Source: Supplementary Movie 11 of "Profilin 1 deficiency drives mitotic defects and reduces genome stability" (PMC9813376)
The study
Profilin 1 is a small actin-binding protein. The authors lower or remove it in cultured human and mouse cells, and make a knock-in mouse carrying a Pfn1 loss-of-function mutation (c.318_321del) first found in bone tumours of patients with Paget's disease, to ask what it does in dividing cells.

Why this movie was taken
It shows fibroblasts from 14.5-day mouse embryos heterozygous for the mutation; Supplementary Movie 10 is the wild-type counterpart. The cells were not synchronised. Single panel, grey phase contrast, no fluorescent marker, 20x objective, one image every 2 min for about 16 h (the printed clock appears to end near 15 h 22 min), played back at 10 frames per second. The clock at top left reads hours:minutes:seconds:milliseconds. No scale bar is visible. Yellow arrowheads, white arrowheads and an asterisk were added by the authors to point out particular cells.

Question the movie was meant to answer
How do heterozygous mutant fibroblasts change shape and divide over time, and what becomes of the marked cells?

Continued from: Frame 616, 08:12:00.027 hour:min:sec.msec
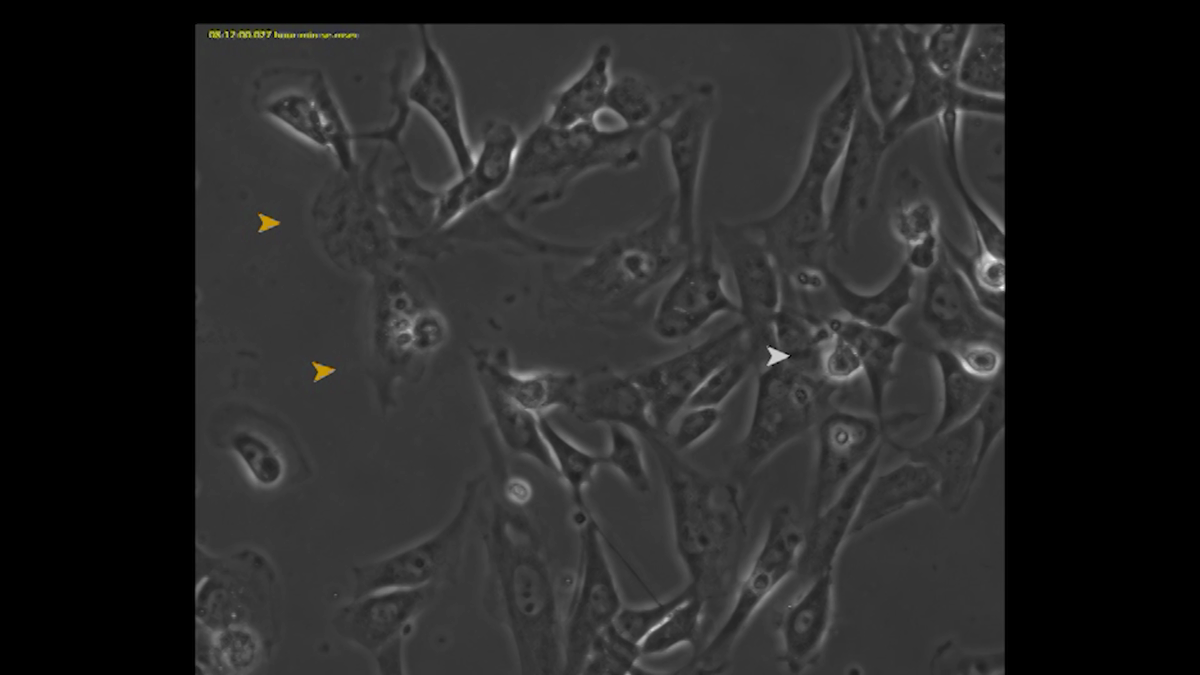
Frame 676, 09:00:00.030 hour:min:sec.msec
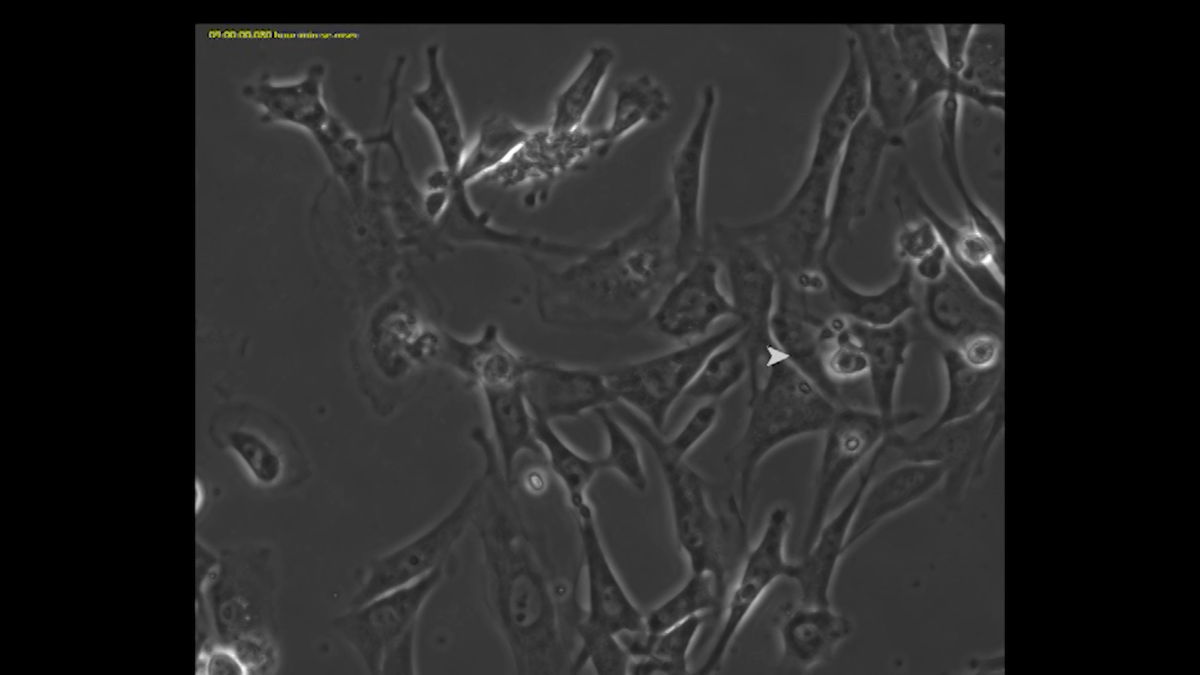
The lower marked fibroblast is rebuilding its adhesions as what looks like a single cell. A thin lamella spreads around its granular centre from about 8:28, so actin assembly at its edge still works. The small granular body against its side is the rounded narrow neighbour, not a daughter, so no second product of its own is visible. Several round inclusions persist in the centre. Failed cytokinesis with multiple nuclei would fit, but vesicles are not excluded. The upper marked cell stays a very thin sheet and shows no division.

At upper centre, a broad flat cell collapses. Its position and the pale, nucleus-like discs seen in it from about 8:10 make it very probably the cell of the second yellow arrowhead, although the dividing neighbour hid part of it in between. It narrows from about 8:38, its edge turns ragged by 8:50, and at 9:00 it is a refractile mass of blebs with dark pieces beside it. No smooth sphere came first, so apoptosis is likelier than mitotic exit. Death of a multinucleate cell after failed division would fit, though the cause is not visible. Both products of the neighbour's division lie along its upper side and stay spread.

The white-arrowhead cell remains compact and filled with round bodies, neither completing its rounding nor respreading.

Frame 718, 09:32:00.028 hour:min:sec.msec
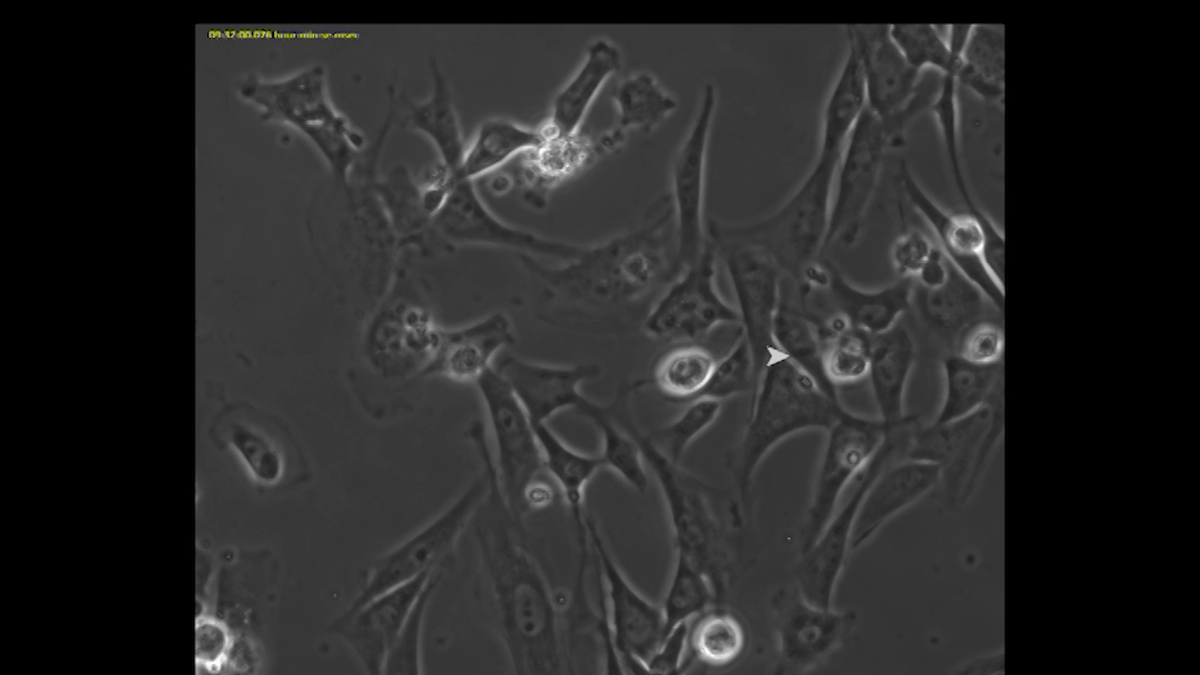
Two more fibroblasts let go and round up, very probably entering mitosis. The spindle cell at the lower edge is still stretched at 9:10, becomes oval and refractile by 9:16, and is a smooth sphere from 9:22. The long cell in the central group still reaches its left-hand neighbour at 9:16, then pulls that end free and shortens into a lens by 9:22 and a near-sphere by 9:32. Adhesion release and cortical tightening within 10 to 15 min match earlier entries, so rounding itself looks intact in these two heterozygous cells; neither has a furrow yet.

The collapsed upper-centre cell first tightens into a refractile knot by 9:16, then small round bodies appear around it from 9:22. Contraction followed by shedding strengthens the case for apoptosis. The lobed piece at its right end separates by 9:06 and spreads as a small polygon. It is the right-hand daughter of the upper-centre division, pulled along by its dying neighbour and then released; the left-hand daughter stays a spread, nucleated spindle.

The white-arrowhead cell stays compact and does not respread.

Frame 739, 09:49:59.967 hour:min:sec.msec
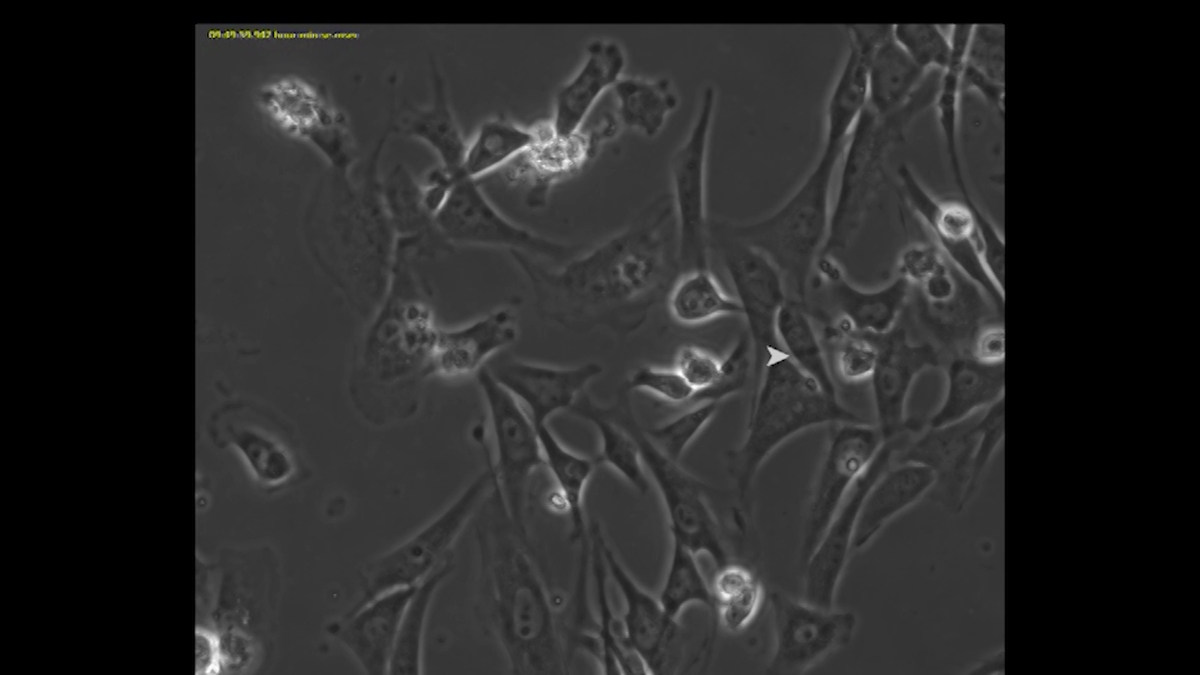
Both newly rounded fibroblasts leave mitosis quickly, one cleanly and one raggedly. The lower-edge cell is still a sphere at 9:36, is pinched by 9:42, and is two equal, round daughters by 9:46, about 20 min after rounding. Its actin-myosin ring stayed confined to the equator, a second clear cytokinesis in these heterozygous cells. The central-group cell is smooth until 9:38, becomes uneven by 9:42 and is a row of lobes by 9:46. By 9:50 it has a flattening left-hand body and a rounder, lobed right-hand one, so division is likely, with contraction probably spilling into the polar cortex. The vesicle-rich cell just above it retracts from 9:42 and is partly rounded, perhaps entering mitosis.

The far upper-left cell contracts from 9:36 and is a mass of blebs by 9:50. It shows no smooth sphere first, so, like the upper-centre cell, it is more probably dying than dividing. The white-arrowhead cell stays compact.

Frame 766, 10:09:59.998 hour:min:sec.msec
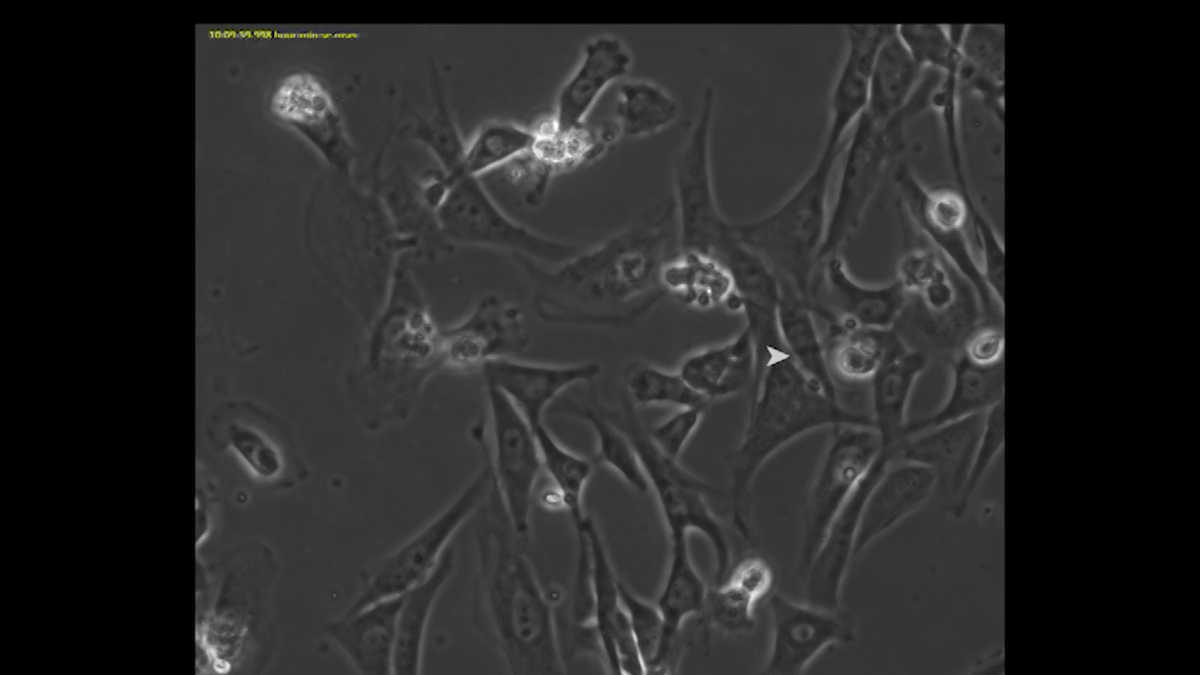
The vesicle-rich fibroblast in the central group rounds up and then loses control of its cortex abruptly. It is a near-sphere on a short tail by 9:54 and still mostly smooth at 10:06, but an elongated row of blebs by 10:08. A smooth round stage, then a change within about 2 min, fits anaphase onset, when cortical contraction is normally focused at the equator; here it probably spreads toward the poles. No furrow is visible, so division is unproven.

Its neighbour has finished a similarly ragged exit. The lobed right-hand body flattens from 9:58 and both bodies lie spread by 10:10, still touching, which favours division. The clean lower-edge division ends unevenly: one daughter spreads while the other stays round and refractile.

The far upper-left cell stays a bright, granular, blebbed mass, which keeps death likely. The flat process beneath it belongs to a separate live cell: the two lay side by side, with a bright seam between them, before the upper one contracted, and they are probably the two products of the division seen there near 4 h. The upper-centre mass stays blebbed, and the white-arrowhead cell looks rounder but has not respread.

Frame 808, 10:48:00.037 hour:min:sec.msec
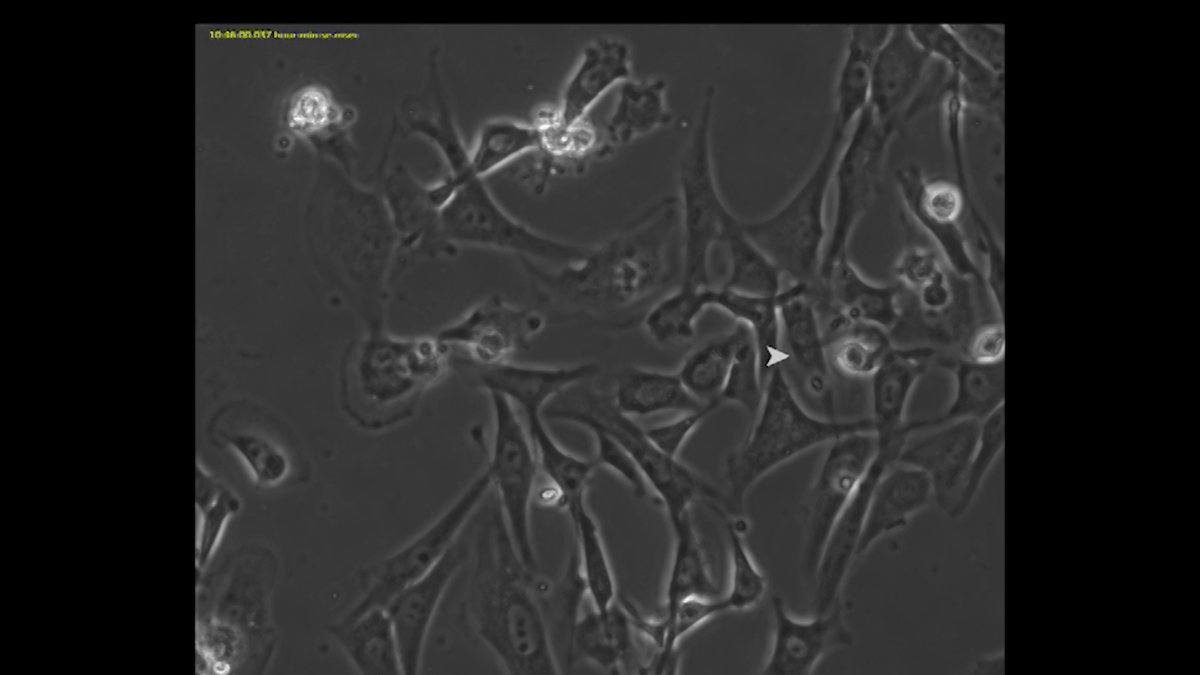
The vesicle-rich central fibroblast comes out of its blebbing and rebuilds adhesions, so it was leaving mitosis, not dying. Its row of lobes stretches by 10:18 and loses most of its brightness by 10:28, leaving an arch with a flattened body at each end. From 10:34 the two ends do not draw apart: the band between them stays broad and dark, and by 10:48 the arch is filling in. Incomplete constriction, with the halves still in one body, is now at least as likely as two daughters on a bridge, though neighbours overlap its right end.

The clean lower-edge division ends well after all: the daughter that stayed round flattens between 10:24 and 10:34 and becomes a tapered cell, about half an hour behind its sister. The lag probably reflects slower adhesion, not failed cytokinesis.

The lower marked left-hand cell extends a broad lamella, so its edge actin still assembles despite its inclusions. The far upper-left mass stays blebbed and by 10:48 has small dark bodies around it, consistent with death. The upper-centre mass and white-arrowhead cell do not respread, while the polygonal daughter beside that mass turns knobbly, with a busy, unstable edge.

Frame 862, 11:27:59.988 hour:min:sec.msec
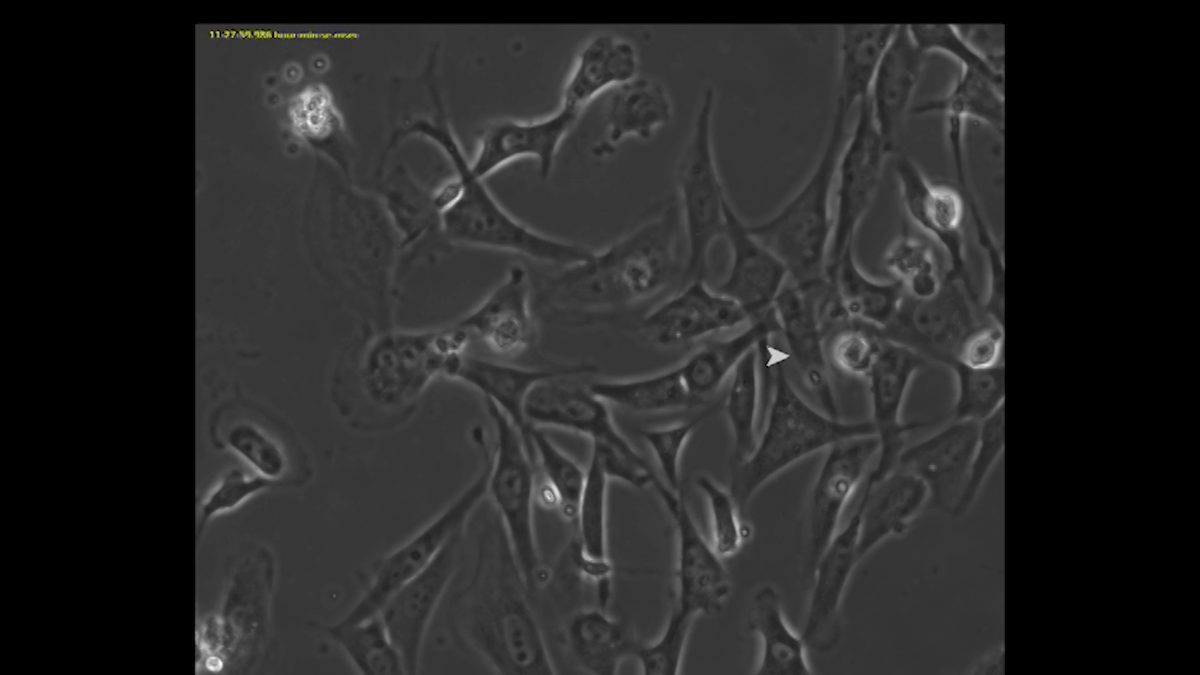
The vesicle-rich central fibroblast ends its disordered exit as a single cell. The hollow of its arch fills in from about 10:50, and by 11:06 both halves lie in one flat body. A dark vesicle that marked the right-hand end travels inward with it, and by 11:28 one tapered cell remains. Constriction has most likely regressed, so a heterozygous cell can bleb, elongate and still fail to separate; its nuclei are not clear enough to count.

The collapsed upper-centre cell is now almost certainly dead. Its blebbed mass loosens by 10:52, drifts off as a free, out-of-focus body by 10:58 and is gone by 11:14. The spindle cell beneath stays spread, with an intact nucleus and a new side process. The far upper-left mass remains blebbed, with more small bodies around it, which also favours apoptosis. The knobbly polygon stays granular and has not smoothed its edge.

The lower marked left-hand cell now shows what look like two round nuclei side by side within one spread body, clearest at 11:14 to 11:22. This strengthens the case for failed cytokinesis, though vesicles remain possible without a DNA marker. A small spindle cell crawls free near the lower edge and shortens by 11:28. The white-arrowhead cell does not respread.

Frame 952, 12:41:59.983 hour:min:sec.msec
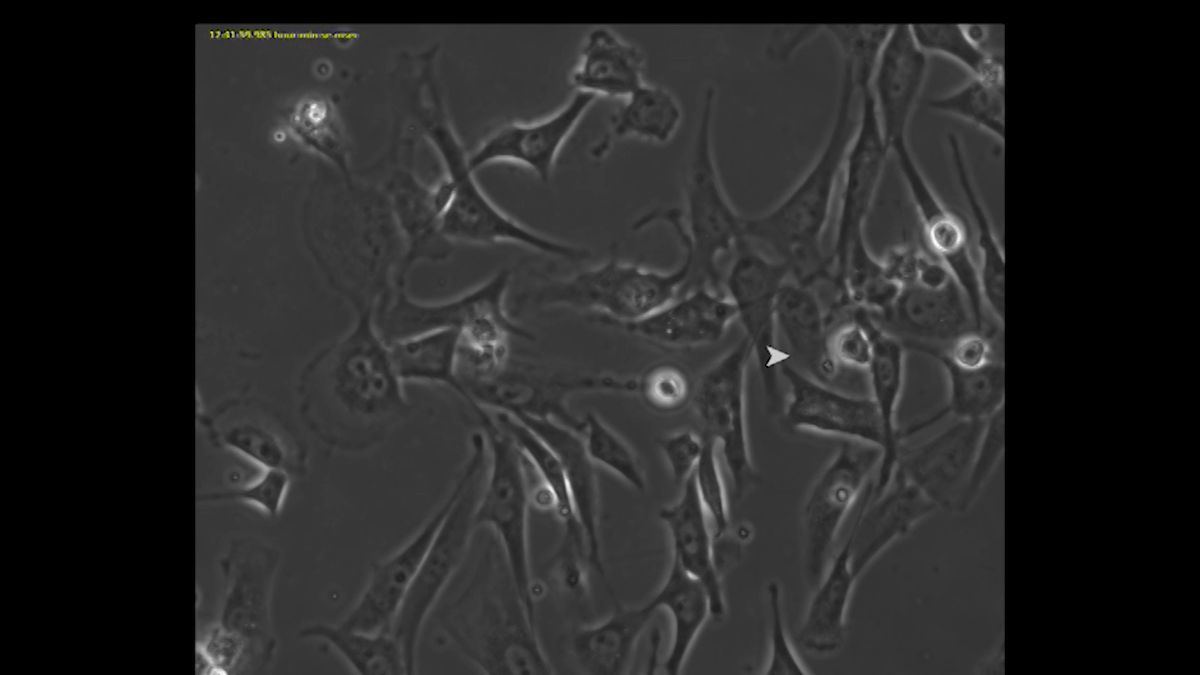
Another fibroblast in the central group rounds up, very probably entering mitosis. It is still a long, tapered cell at 12:16, pear-shaped by 12:20 and nearly spherical by 12:28, trailing a beaded strand toward the left-hand neighbours, and it is still round at 12:42 with no furrow. The strand is probably tail membrane and retraction fibres left on the old adhesions. By contrast, the refractile cell lying over the upper-right spindle cell has been a smooth sphere since about 9:50, nearly three hours; arrested mitosis or a poorly attached, dying cell would both fit. The triangular cell below the white arrowhead, very probably the first marked cell by its many pale discs, pulls in its lower corner after 12:28, which could be migration or early rounding.

The small spindle cell near the lower edge re-elongates by 11:54, so its shortening was not mitotic entry. The knobbly polygon spreads smoother edges by 12:42, so it is probably alive. The far upper-left mass shrinks and dims over its flat neighbour, leaving loss of dead fragments likelier than respreading. The lower marked left-hand cell keeps two ring-shaped nuclei with dark nucleoli, consistent with binucleation, while the white-arrowhead cell stays compact.

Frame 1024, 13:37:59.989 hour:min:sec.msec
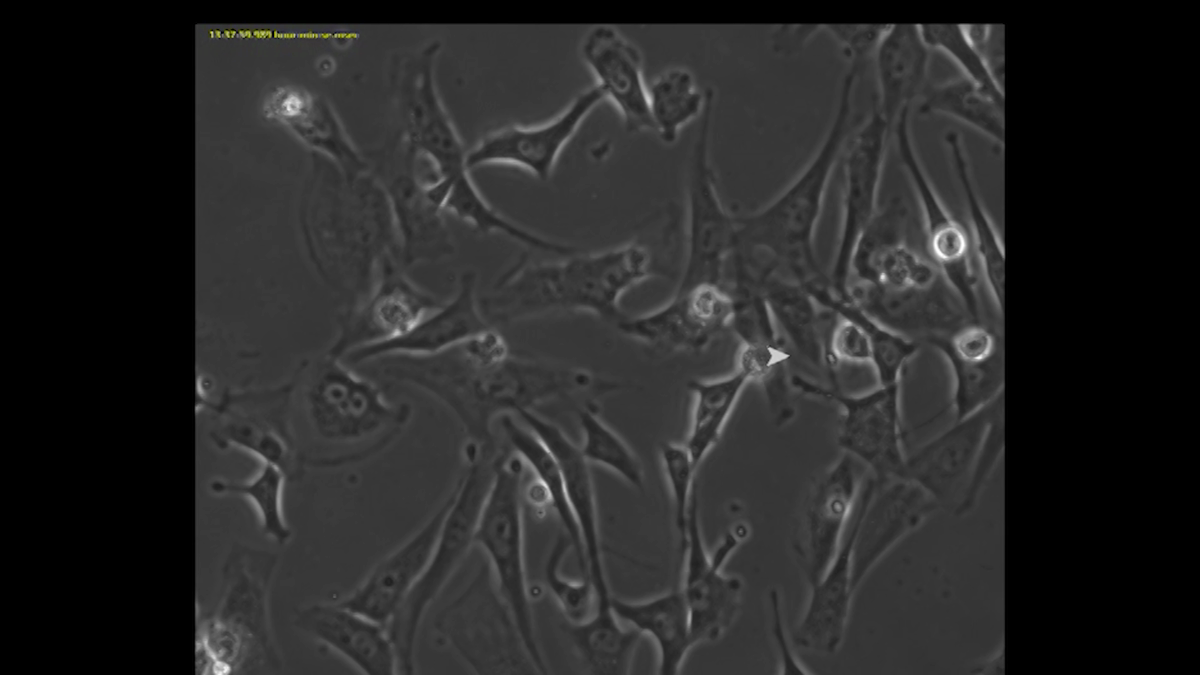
The cell that rounded in the central group is losing its hold without having divided, and a neighbour now rounds beside it. The first is a lone sphere at 12:54, then dims and turns granular by 13:06. The refractile partner with a tail that touches it at 13:00 is not its daughter: the flat, nucleated cell next to it narrows at 12:48, becomes a compact block at 12:54 and is oval by 13:00. The smaller, granular body is squeezed behind the newcomer by 13:18 and is probably the one sliding over the neighbours from 13:24. At 13:38 both are dim, granular and not respread, as weakly attached or dying cells would be.

The lower marked left-hand cell now shows two clear nucleus-like discs with dark nucleoli inside one outline, the best evidence yet for failed cytokinesis and binucleation. The triangular, disc-filled cell below the white arrowhead pulls in its left side, leaving a beaded strand, but stays flat, so migration is likelier than mitotic entry.

The remains at far upper left now ride on an elongating, flat cell, probably the sister that lay beside it. The upper-right sphere has stayed round for nearly four hours, the white-arrowhead cell stays compact, and the knobbly polygon becomes lobed again.

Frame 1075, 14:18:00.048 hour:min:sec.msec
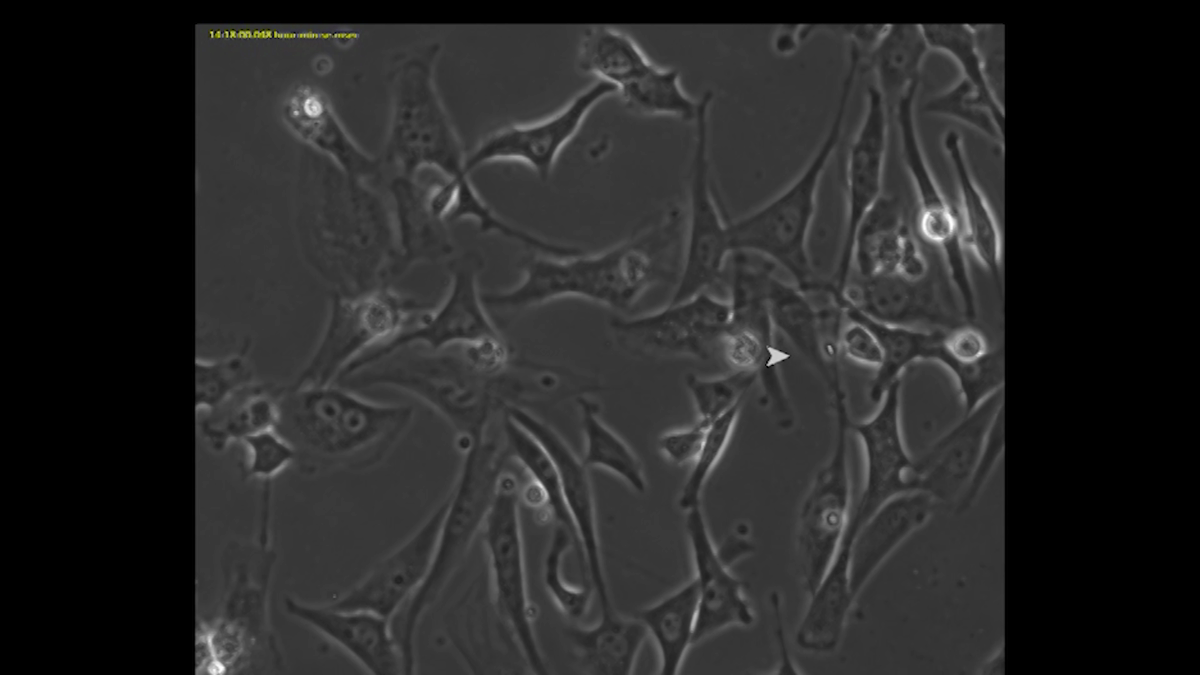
Weak adhesion now decides the fate of one of the two central round bodies. It slides upward over its neighbours from 13:46, floats out over open space by 14:04 and is gone by 14:12. It is probably the cell that rounded near 12:28, lost after about an hour and a half without any sign of division; death or poor anchorage would both fit. The other stays beside its neighbours, granular and rounded, so it has not yet rebuilt spread adhesions.

The lower marked left-hand cell keeps both nucleus-like discs while its single body stretches and tapers. Binucleation therefore looks stable, and failed cytokinesis has not stopped actin-based shape change. The knobbly polygon respreads by 13:52 and stays tapered, so it is probably alive. The triangular cell near the arrowhead, still filled with pale discs, reels in its beaded strand and narrows while flat. This supports migration, so a multinucleate cell can still crawl.

At the left margin, a small spindle cell elongates by 13:58, then pulls its body toward its neighbours by 14:18, leaving a thin tail. The upper-right sphere has been round for over four hours without a furrow.

